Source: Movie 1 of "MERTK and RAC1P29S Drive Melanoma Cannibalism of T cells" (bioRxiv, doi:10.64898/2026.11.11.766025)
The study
The authors co-culture human melanoma lines with Jurkat T cells (a human leukaemia T cell line) and ask whether RAC1 P29S, a hyperactivating mutation in a GTPase that regulates actin, affects how melanoma cells interact with and take up other cells. They compare the patient-derived line IGR1, which carries the mutation, with a line in which it was reverted to wild type.

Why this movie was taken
It follows the mutant line, IGR1-RAC1 P29S (label in the frames), with Jurkat cells killed by heat (56°C, 30 min) and labelled with pHrodo, a dye that fluoresces in acidic surroundings such as lysosomes and is used as a readout of phagocytosis. Single panel: brightfield in grey, pHrodo in magenta. The melanoma cells have no colour of their own here. The target:melanoma ratio is not stated for this movie. One frame per hour, printed clock 0 to 24 h from the start of co-culture. Scale bar 200 µm; printed field 0.88 x 0.65 mm.

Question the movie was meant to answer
Does the pHrodo signal change during the co-culture, and if so, when and where?

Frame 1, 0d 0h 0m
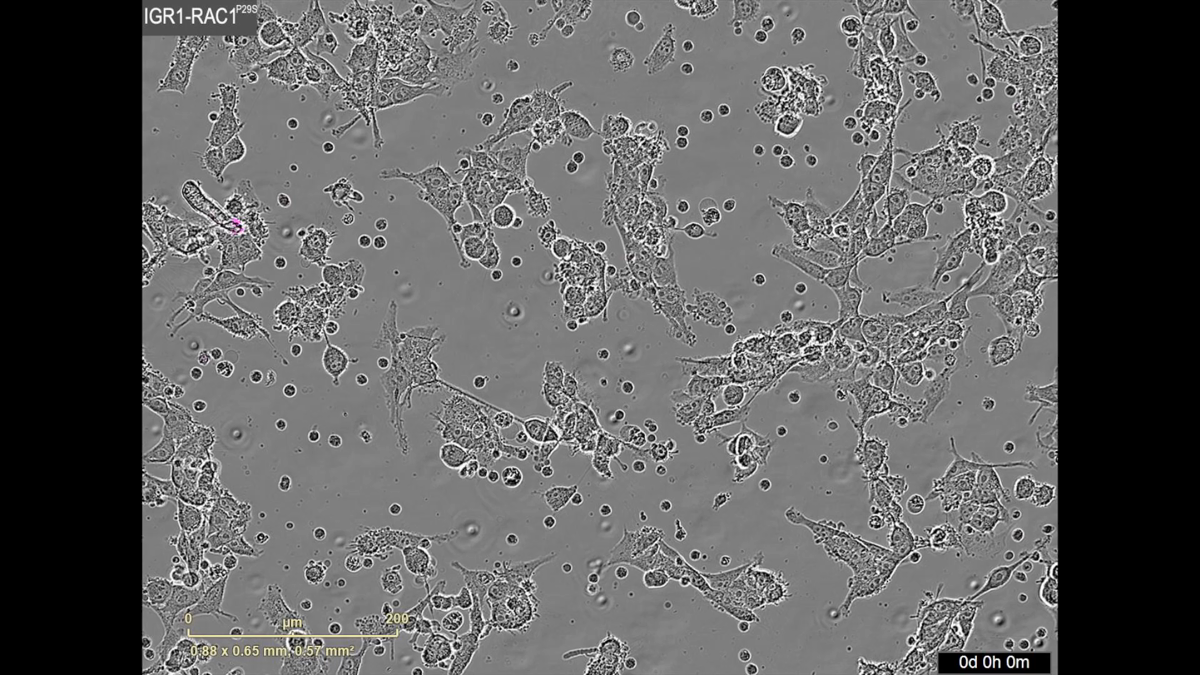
The IGR1-RAC1 P29S melanoma cells are the potential eaters here, and the heat-killed Jurkat cells are the prey. The melanoma cells adhere in branching islands, some spread with long processes, others rounded or granular and piled on neighbours. The Jurkat cells are probably the compact spheres, roughly 10-12 µm across, scattered singly in the gaps and along island edges, though some could be rounded melanoma cells or debris.

In professional phagocytes, Rac1 drives the actin polymerisation that pushes membrane around a bound particle; the sealed phagosome then acidifies through proton pumps and fuses with lysosomes. RAC1 P29S exchanges nucleotide quickly and so sits more often in its active, GTP-bound form, which could favour such engulfment. Because the targets are dead, they cannot invade a host by their own motility, so internalisation would have to be the melanoma cell's work. pHrodo reports the acidification step, so it should lag behind contact and uptake.

At time zero the system is essentially at baseline: the Jurkat cells are almost all dark, as expected for dye at neutral medium pH, even where they touch melanoma cells. The one pHrodo patch lies in a cluster beside a rod-like object; it may be early acidified material or non-specific fluorescence, and one frame cannot separate these.

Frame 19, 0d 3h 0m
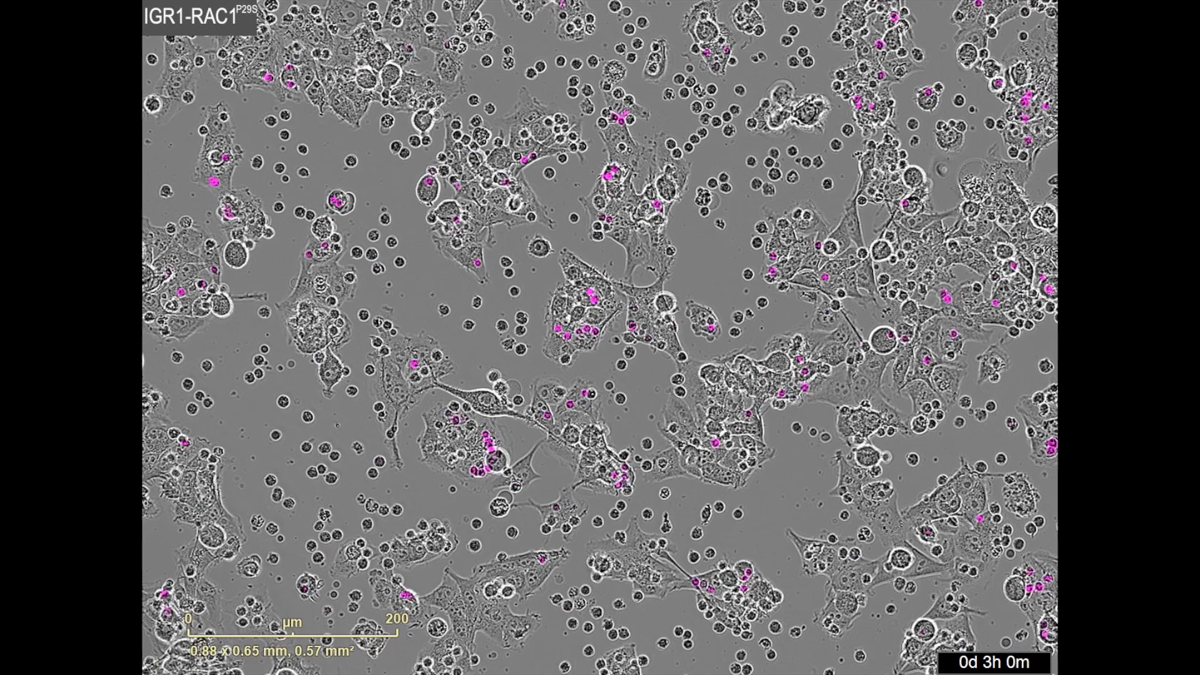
The melanoma cells have begun to take heat-killed Jurkat cells into acidic compartments. About 15 pHrodo spots appear in the islands by 1 h, about 60 by 2 h and about 90 by 3 h, and they brighten as they multiply. Most are compact, about the size of a Jurkat cell or smaller, and several can cluster on one melanoma cell or group, so some cells probably take up more than one target. The many Jurkat cells lying free between islands stay dark, which argues against acidified medium or spontaneous dye activation. The delay fits binding and engulfment followed by phagosome acidification, though hourly frames cannot time these steps, and brightfield cannot prove each spot is inside a cell.

The time-zero frame undercounted targets: far more are visible by 1 h, probably because they were still settling, so contact also started unevenly. Meanwhile many melanoma cells flatten and spread, placing more membrane against prey. In the companion movie of the reverted wild-type line almost no pHrodo appears over the same hours, although targets touch its cells too. That points to a role for P29S, but the wild-type field is denser and holds fewer visible targets.

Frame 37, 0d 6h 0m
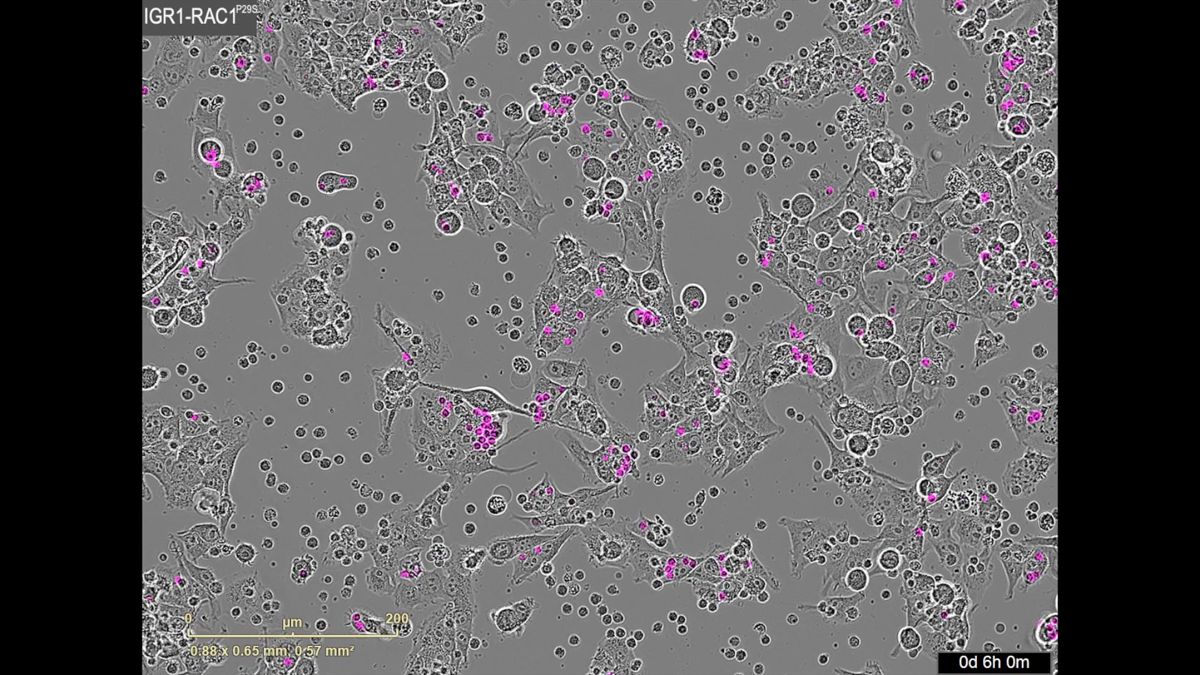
Uptake continues, with the pHrodo-positive area nearly doubling since 3 h, and the load becomes uneven between melanoma cells. The large granular cell beside the spindle-shaped process goes from a handful of pHrodo spots to a packed cluster of about ten or more by 4-5 h, and keeps it at 6 h, while many neighbours in contact with Jurkat cells hold one or none. Many spots still look like discrete, Jurkat-sized bodies, so targets are probably acidified largely whole, with little breakdown yet.

The case for internalisation strengthens. A small isolated melanoma cell carrying one spot appears to round up by 6 h with the signal still inside its outline, and other rounded cells also contain signal; hourly sampling leaves that cell's identity probable, and whether rounding means mitosis or detachment is unclear. Free Jurkat cells remain dark and are being used up: isolated dark spheres in the gaps fall by about a third between 3 and 6 h. This is consistent with capture, though clumping, lysis and drift could contribute. The unevenness may reflect local prey supply or differing phagocytic capacity.

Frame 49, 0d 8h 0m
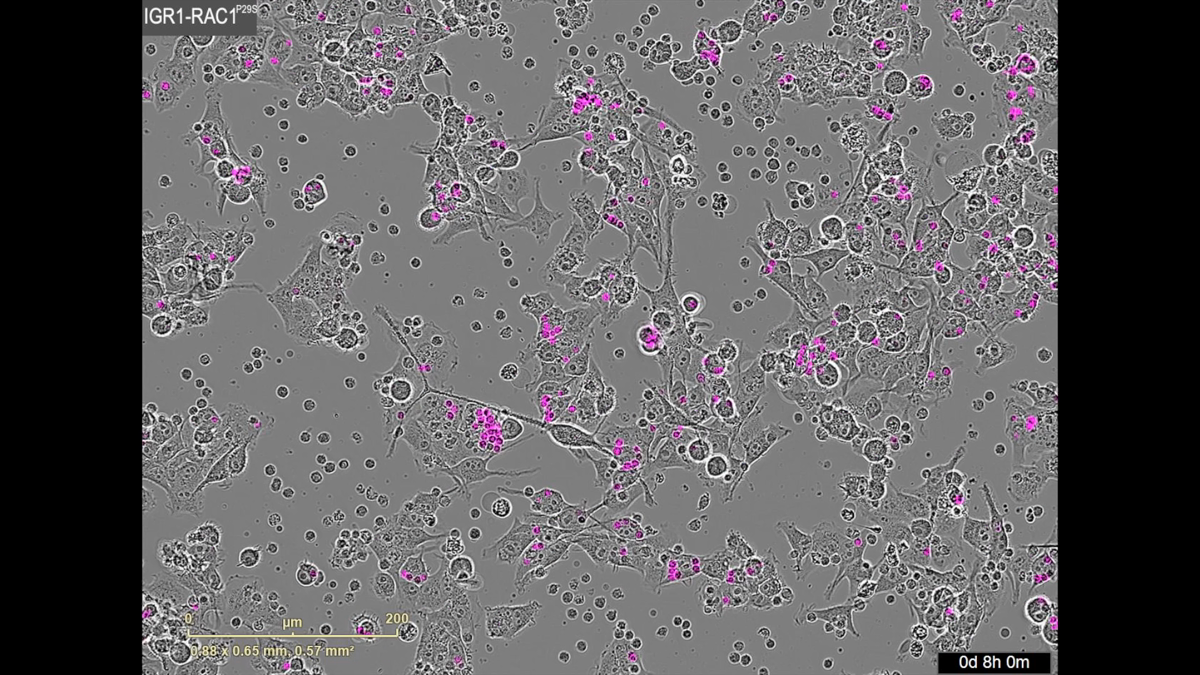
The melanoma cells keep acidifying new prey across the islands as well as in cells that are already loaded: separate pHrodo spots and total signal both rise by about a quarter between 6 and 8 h. The packed granular cell gains several more positive bodies, now roughly fifteen or more, so its capacity is not yet exhausted. Many are still discrete and round, so breakdown probably still lags behind acidification. The remaining free Jurkat cells stay dark, but isolated ones are down to less than half of their number at 1 h, so prey supply may soon limit uptake.

A heavily loaded cell at the tip of the central island rounds up further by 8 h, its signal gathered inside its outline, and the isolated one-spot cell keeps its spot while changing shape. Both favour internal cargo over loosely attached prey. The rounding could be mitosis, loosened adhesion or stress; no division or death is clear here.

The melanoma cells also stay motile: the spindle cell's body appears to shift about 70 µm along its process between 6 and 7 h and about 90 µm by 8 h, if it is the same cell. Such movement, known to depend on Rac-driven actin in other cells, would bring them to fresh prey.

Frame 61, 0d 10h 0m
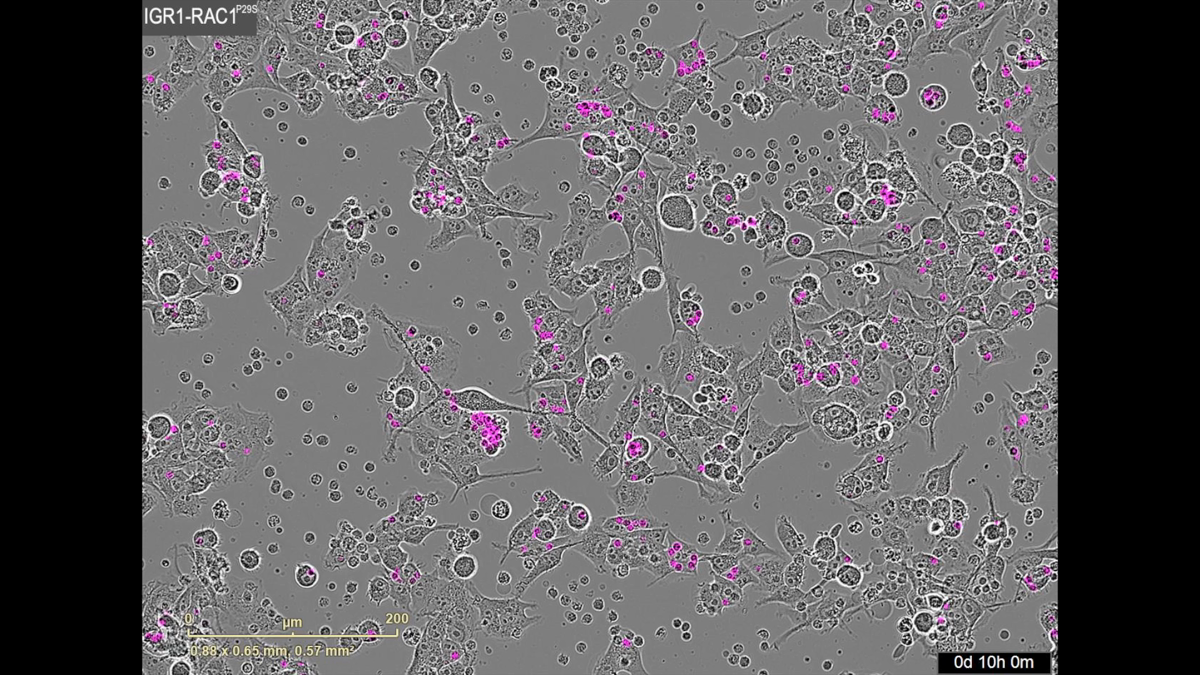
The melanoma cells mainly reshape and move with cargo they have already acidified, and the overall pHrodo signal rises by only about a tenth. A compact, strongly positive cell near the top edge spreads by 10 h into a flat cell with several spots distributed across its body. If it is the same cell, rounding was reversible here and a heavy load did not prevent adhesion, which also favours internal cargo. In the packed granular cell the bodies now look less discrete and partly merge; this could be crowding, overlap or early breakdown, so digestion is not established.

The spindle cell's body returns about 85 µm along its process by 9 h and at 10 h lies beside that cluster, so its movement looks back-and-forth rather than directed. Another long process thins and shortens while a large, dark, rounded cell appears beside it, perhaps a retracted or drifting neighbour.

A new group of positive spots appears in a former gap by 10 h, perhaps carried in by a migrating cell or shed by one. The free Jurkat cells that remain stay dark, but they are now only about a quarter as numerous as at 1 h, so dwindling prey could explain the slower rise.

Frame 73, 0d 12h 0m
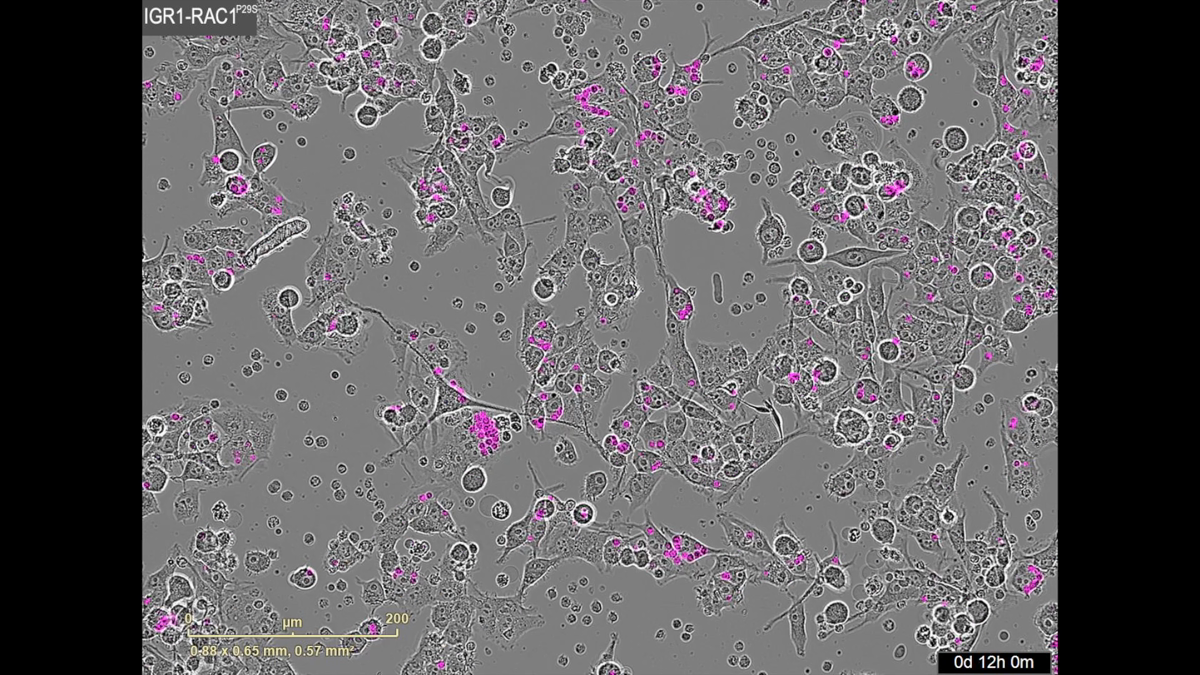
The melanoma cells are mostly holding and moving their acidified cargo, with little obvious net gain in pHrodo signal. A rounded cell near the top edge shifts about 30 µm with several positive spots still inside its outline, and the rounded cell beside the right-hand spindle cell keeps its single spot. This retention through movement favours internal cargo.

The packed bodies beside the long process look discrete and round again within a flattened host, so the merging noted at 10 h was probably crowding or rounding rather than digestion.

Some rounded cells may re-adhere. The loaded round cell in the lower central island is no longer recognisable by 12 h, and spots lie among flatter cells there; re-spreading is likely, but division between frames is possible. The large dark rounded cell elongates by 11 h and is replaced by a granular, pHrodo-positive mass by 12 h. The positive group that appeared in the gap joined it by 11 h, so this may be spreading, merging of neighbours or death. Isolated free Jurkat cells stay dark and have fallen to about a fifth of their number at 1 h, with the survivors looking paler, so the stall in uptake coincides with prey running out.

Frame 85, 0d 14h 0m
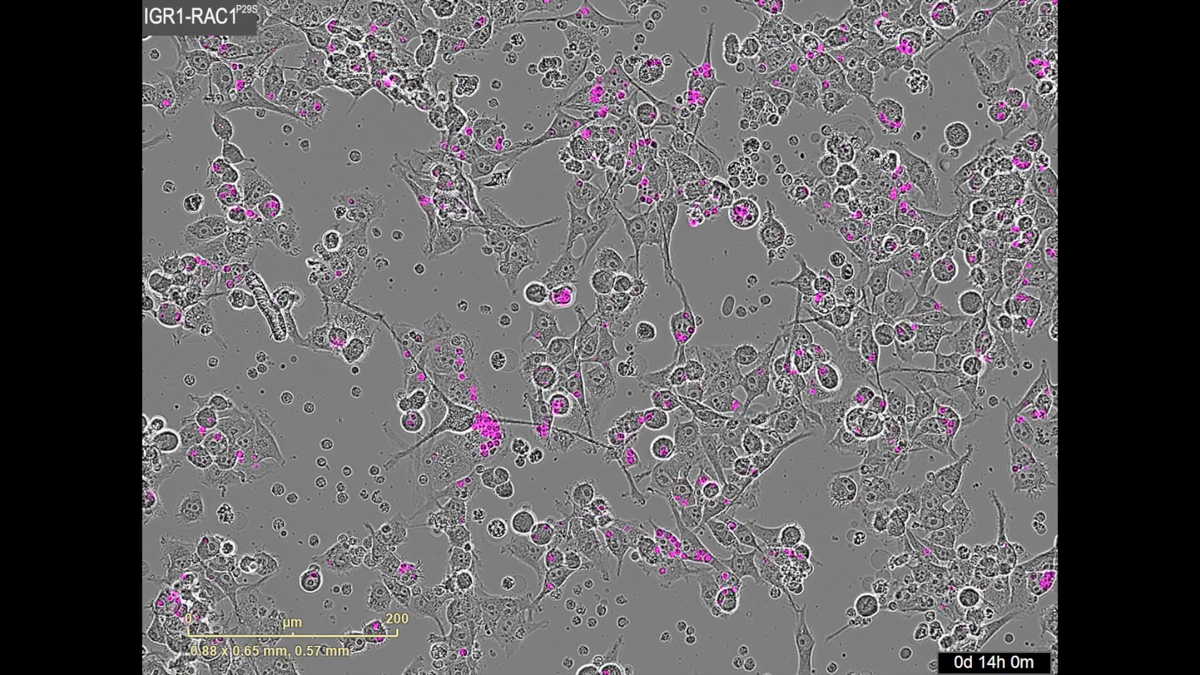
The melanoma cells continue to round, re-spread and carry acidified cargo, with no obvious net gain in pHrodo signal. The granular mass at the edge of the central island resolves: by 13 h a large, dark, elongated cell lies against a tight cluster of positive bodies, and by 14 h a rounded cell holds several of them inside its outline while others remain beside it. This weakens the reading of the mass as simple death and fits neighbouring cells reshaping around shared or adjacent cargo, though passing of cargo between cells cannot be shown.

A loaded cell in the island below rounds up by 13 h and probably shifts about 30 µm by 14 h with its signal intact, again favouring internal cargo. The right-hand spindle cell and its one-spot neighbour can no longer be traced after 12 h.

The packed cluster persists, so digestion is slow or not yet visible. Isolated free Jurkat cells remain dark but are now only about a sixth as numerous as at 1 h, so uptake is probably limited by prey as well as balanced by signal loss. Capture need not account for all of that loss: free targets thin out similarly in the companion wild-type movie, where almost no pHrodo appears, so clumping, lysis or sticking to cells must contribute.

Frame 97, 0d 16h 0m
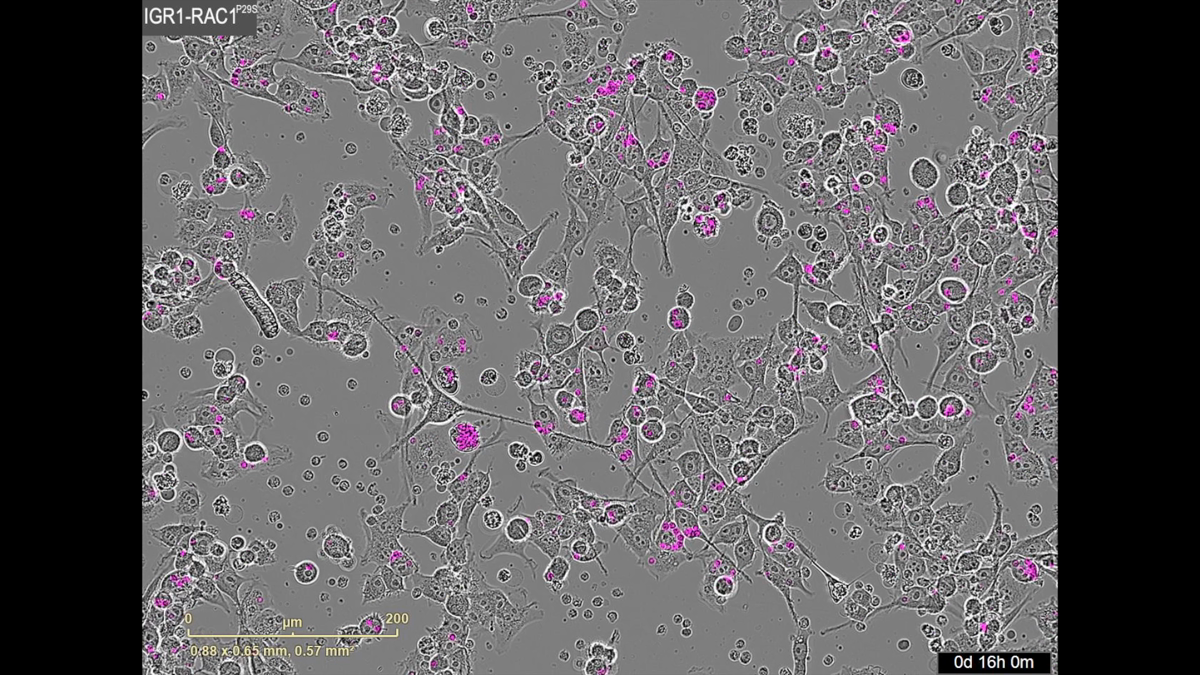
Several heavily loaded melanoma cells now retract and round up, carrying their acidified cargo with them. The packed cluster beside the long process stays irregular through 15 h, then by 16 h lies inside one compact sphere about 30 µm across. This is strong evidence that one cell holds many prey. Its signal drops by about 40% as it rounds, which stacking of bodies or weaker acidity could explain. A flat granular cell appears to remain beside it, so the flattened host I described earlier may have been a separate, underlying neighbour.

The loaded cell at the end of a process hanging from the central island loses that attachment by 15 h and becomes an isolated sphere, its pHrodo signal still inside. By 16 h the sphere is slightly smaller and a second, unlabelled round cell sits against it; unequal division with all cargo in one daughter would fit, as would a neighbour arriving. An elongated loaded cell at the island's upper edge likewise gives way to a strongly positive sphere. Shape change within an hour fits actomyosin-driven retraction, but mitotic rounding, weakened adhesion or early death remain possible. Total signal is slightly lower than at 15 h, and the few remaining free Jurkat cells stay dark.

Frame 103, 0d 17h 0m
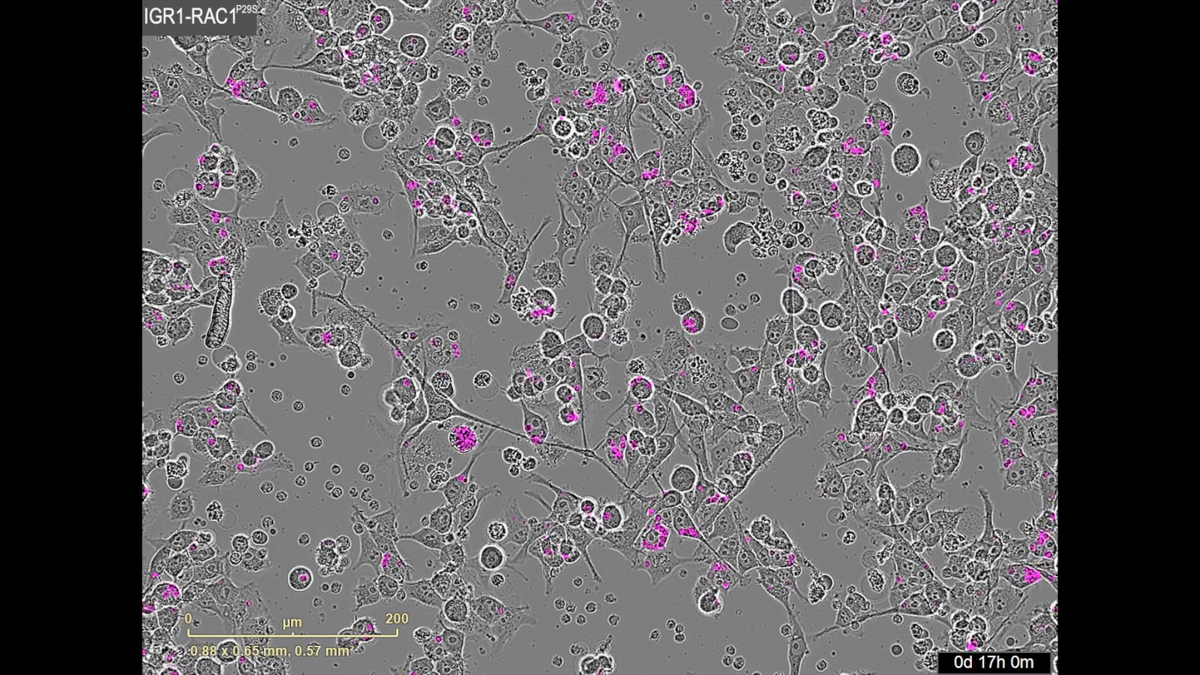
The loaded melanoma cells diverge in shape: some probably begin to re-spread, while others stay rounded with their cargo. The strongly positive sphere at the upper edge of the central island gives way to a less regular, elongated cell with its signal gathered at one side. A granular positive cluster on the same island's flank is replaced by spots lying among flatter cells. If these are the same cells, rounding was brief and reversible, which weakens death as its cause there. The packed sphere beside the long process and the isolated sphere still hold their signal an hour later, so their rounding could be prolonged arrest, stress or poor adhesion.

A cell on the thin process linking two islands probably rounds up; a line across it could be a metaphase plate or the process itself. Nearby, a crescent-shaped cell abuts a granular cluster with no pHrodo signal, so contact or clumping alone does not produce signal. Overall signal changes little, and free Jurkat cells stay dark.

